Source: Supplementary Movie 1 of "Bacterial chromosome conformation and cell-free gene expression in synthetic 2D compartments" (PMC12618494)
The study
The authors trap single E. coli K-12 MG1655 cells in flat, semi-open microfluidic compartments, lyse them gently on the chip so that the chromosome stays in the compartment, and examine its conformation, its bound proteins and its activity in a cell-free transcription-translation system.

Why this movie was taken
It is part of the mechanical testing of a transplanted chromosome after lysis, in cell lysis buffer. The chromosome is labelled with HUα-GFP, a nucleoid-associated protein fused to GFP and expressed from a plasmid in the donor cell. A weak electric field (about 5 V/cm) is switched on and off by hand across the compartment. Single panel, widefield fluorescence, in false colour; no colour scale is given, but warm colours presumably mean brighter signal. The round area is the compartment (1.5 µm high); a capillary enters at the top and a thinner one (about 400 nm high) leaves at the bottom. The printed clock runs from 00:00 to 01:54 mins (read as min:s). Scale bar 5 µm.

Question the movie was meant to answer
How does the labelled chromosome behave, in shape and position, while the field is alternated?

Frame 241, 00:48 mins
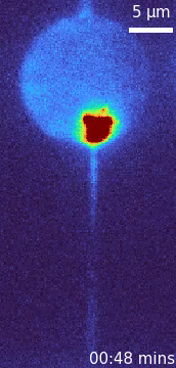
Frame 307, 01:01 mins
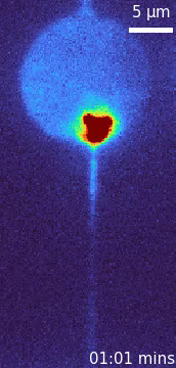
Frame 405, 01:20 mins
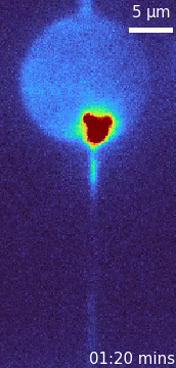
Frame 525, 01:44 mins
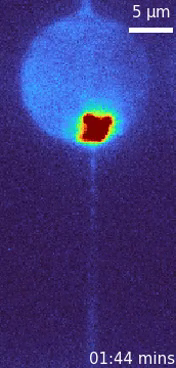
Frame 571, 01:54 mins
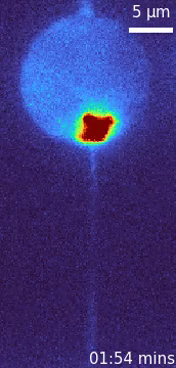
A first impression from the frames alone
A deep HU-GFP clump reappears in the final pull at nearly the same depth and with a similar outward creep as in the pull before. In the kymograph, the 01:24-01:29 pull contains a clump that starts about 6.5-7 µm inside and slides outward beyond 10 µm. The DNA then clears almost fully. In the next pull (01:33-01:36), a similar diagonal streak starts near the same depth and creeps outward again until the pull ends. If clumps were random bunching, their depth should differ between pulls. A repeat suggests that the chromosome keeps a physical memory: a specific large loop, plectoneme, knot or HU-rich domain that goes back into the core and is paid out again. The rival reading is that clumps are released past a fixed channel feature near 6 µm. There are only two repeats, so confidence is moderate.

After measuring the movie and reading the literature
DNA clump repeats, starting at a channel mark
In 2 of 13 electric pulls on one bacterial chromosome, a bright DNA clump appears at the same depth in the thin channel and creeps outward at the same speed, but it starts just past a mark fixed in the channel, so the repeat does not prove that the chromosome remembers its fold.

The test that would settle this, following one piece of DNA through retraction or using another chromosome in the same channel, cannot be run on this movie. One test that could be run came out against the stronger claim.

A chromosome freed from its cell is pulled by its leading DNA into a thin channel and lets go again, 13 times. In 2 of 13 pulls, the last two, a deep bright clump is clear at row 208, 6.1 µm inside, and creeps out at 1.03 and 1.02 µm/s for 1.6 s. The first reader saw this correctly. In the last pull, however, it stops near 8 µm before the pull ends, and in the long pull it reaches about 9.3 µm.

The channel has a strong fixed pattern. In all pulls brightness drops at the same rows, near 200, 228 and 255. Uncorrected, the last two pulls resemble the early ones as much as each other. The clump's start lies just past the first step. Earlier, the bright front stalls before it, at row 199 in pull 392; it passes stably only in the last two pulls, and there the clump appears, fed by material lost from the near side. The neighbouring clump is spaced differently in the two pulls. A fixed site therefore explains the shared start well.

Something may remain. With the static pattern removed, these two pulls match best of 36 pairs, 0.86 against 0.56, and movement alone gives 0.81 against 0.57. Yet reversing time still gives 0.67, the long pull offers more windows to match, and alignment by tip passage shows no early match. These are also the only two pulls in which much DNA passes the site, so similar clumps could form anew. If the clump were a fixed piece of DNA, fluorescence ahead of it should stay constant in both pulls. It does not: a correction that steadies the long pull unsteadies the last one.

Seen: two matching tracks and a static band at their start. Untested: what the band is, and whether the DNA is the same. I favour a hybrid at about 45%, with the channel alone at 35%, for this one chromosome only.

The authors plot this recording in Fig. 2b, call the blobs stable and show persistent blobs in other chromosomes. The chip figures show no feature inside the channel. Only the depth comparison and the static band are added here. Persistent knots and DNA held at barriers are known.

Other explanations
1. CHANNEL FEATURE ALONE, about 35%. For: common start at the static step, clump only when the bright front passes row 200, halts near static bumps at 225 and 237, different spacing. Against: the moving residual of this pair stands out after the static pattern is removed (0.81), but site-only release of enough DNA predicts this too. The step has no named cause: the chip figure shows one nominal 0.4 µm height and cannot resolve it.
2. STRONG MEMORY (one loop, knot or HU-rich domain alone sets the depth), about 15%. For: same path; authors call blobs stable. Against: no clear clump in 11 of 13 pulls, including the one just before; start equal to a fixed step; spacing differs; fluorescence ahead of the clump at emergence differs (2,907 vs 2,072 raw) and is not constant in both pulls under any correction tried.
3. COMMON SPEED AS MEMORY: weak. The tips also advance under similar fields, so similar speeds are expected.
4. DISPLAY OR CODEC ARTEFACT, under 5%. The clump moves, and the authors' Fig. 2b shows the same streaks and fixed bands.

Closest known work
- PMC12618494 (source, opened): nearest. Same recording, says blobs are stable and plots the repeats. Left as new: only the pull-to-pull depth comparison and the finding that the start coincides with a static band.
- PMC5904144 (opened): knots in single DNA in nanochannels are persistent, localised bright features, folds unravel. Differs: bare DNA, flow compression.
- PMC5634460 (opened): DNA held at geometric barriers in nanofunnels and released as the field rises; supports the site reading. Differs: phage DNA, designed funnel.
- PMC11873781 (opened): on-chip extraction of bacterial nucleoids; no repeated pulling in passages read.
- PMC9234588 (abstract only): MukB compacts DNA; possible blob mechanism, untested here.

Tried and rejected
- Constant fluorescence ahead of the clump as proof of a material unit: rejected. Coefficient of variation in the long and last pull is 0.19 and 0.09 uncorrected, 0.09 and 0.12 with half correction, 0.05 and 0.20 with full correction, 0.12 and 0.13 without the row-255 step. The correction that steadies one pull unsteadies the other; my first draft used only the favourable full correction.
- Raw plateau correlation as memory: static bands give the same with early pulls.
- Alignment by time since tip passage: pair not special at early lags.
- Time reversal and row shifts: reduce the weight of the 0.86 match.
- Clump mass doubling past row 228: inflated by the correction.
- Tracking a deep clump in pull 392: tracker collapsed onto the middle clump.
- Retraction: about 4-5 frames, too fast to follow identity.
- Off-channel steps: lateral background shows no matching sharp steps.

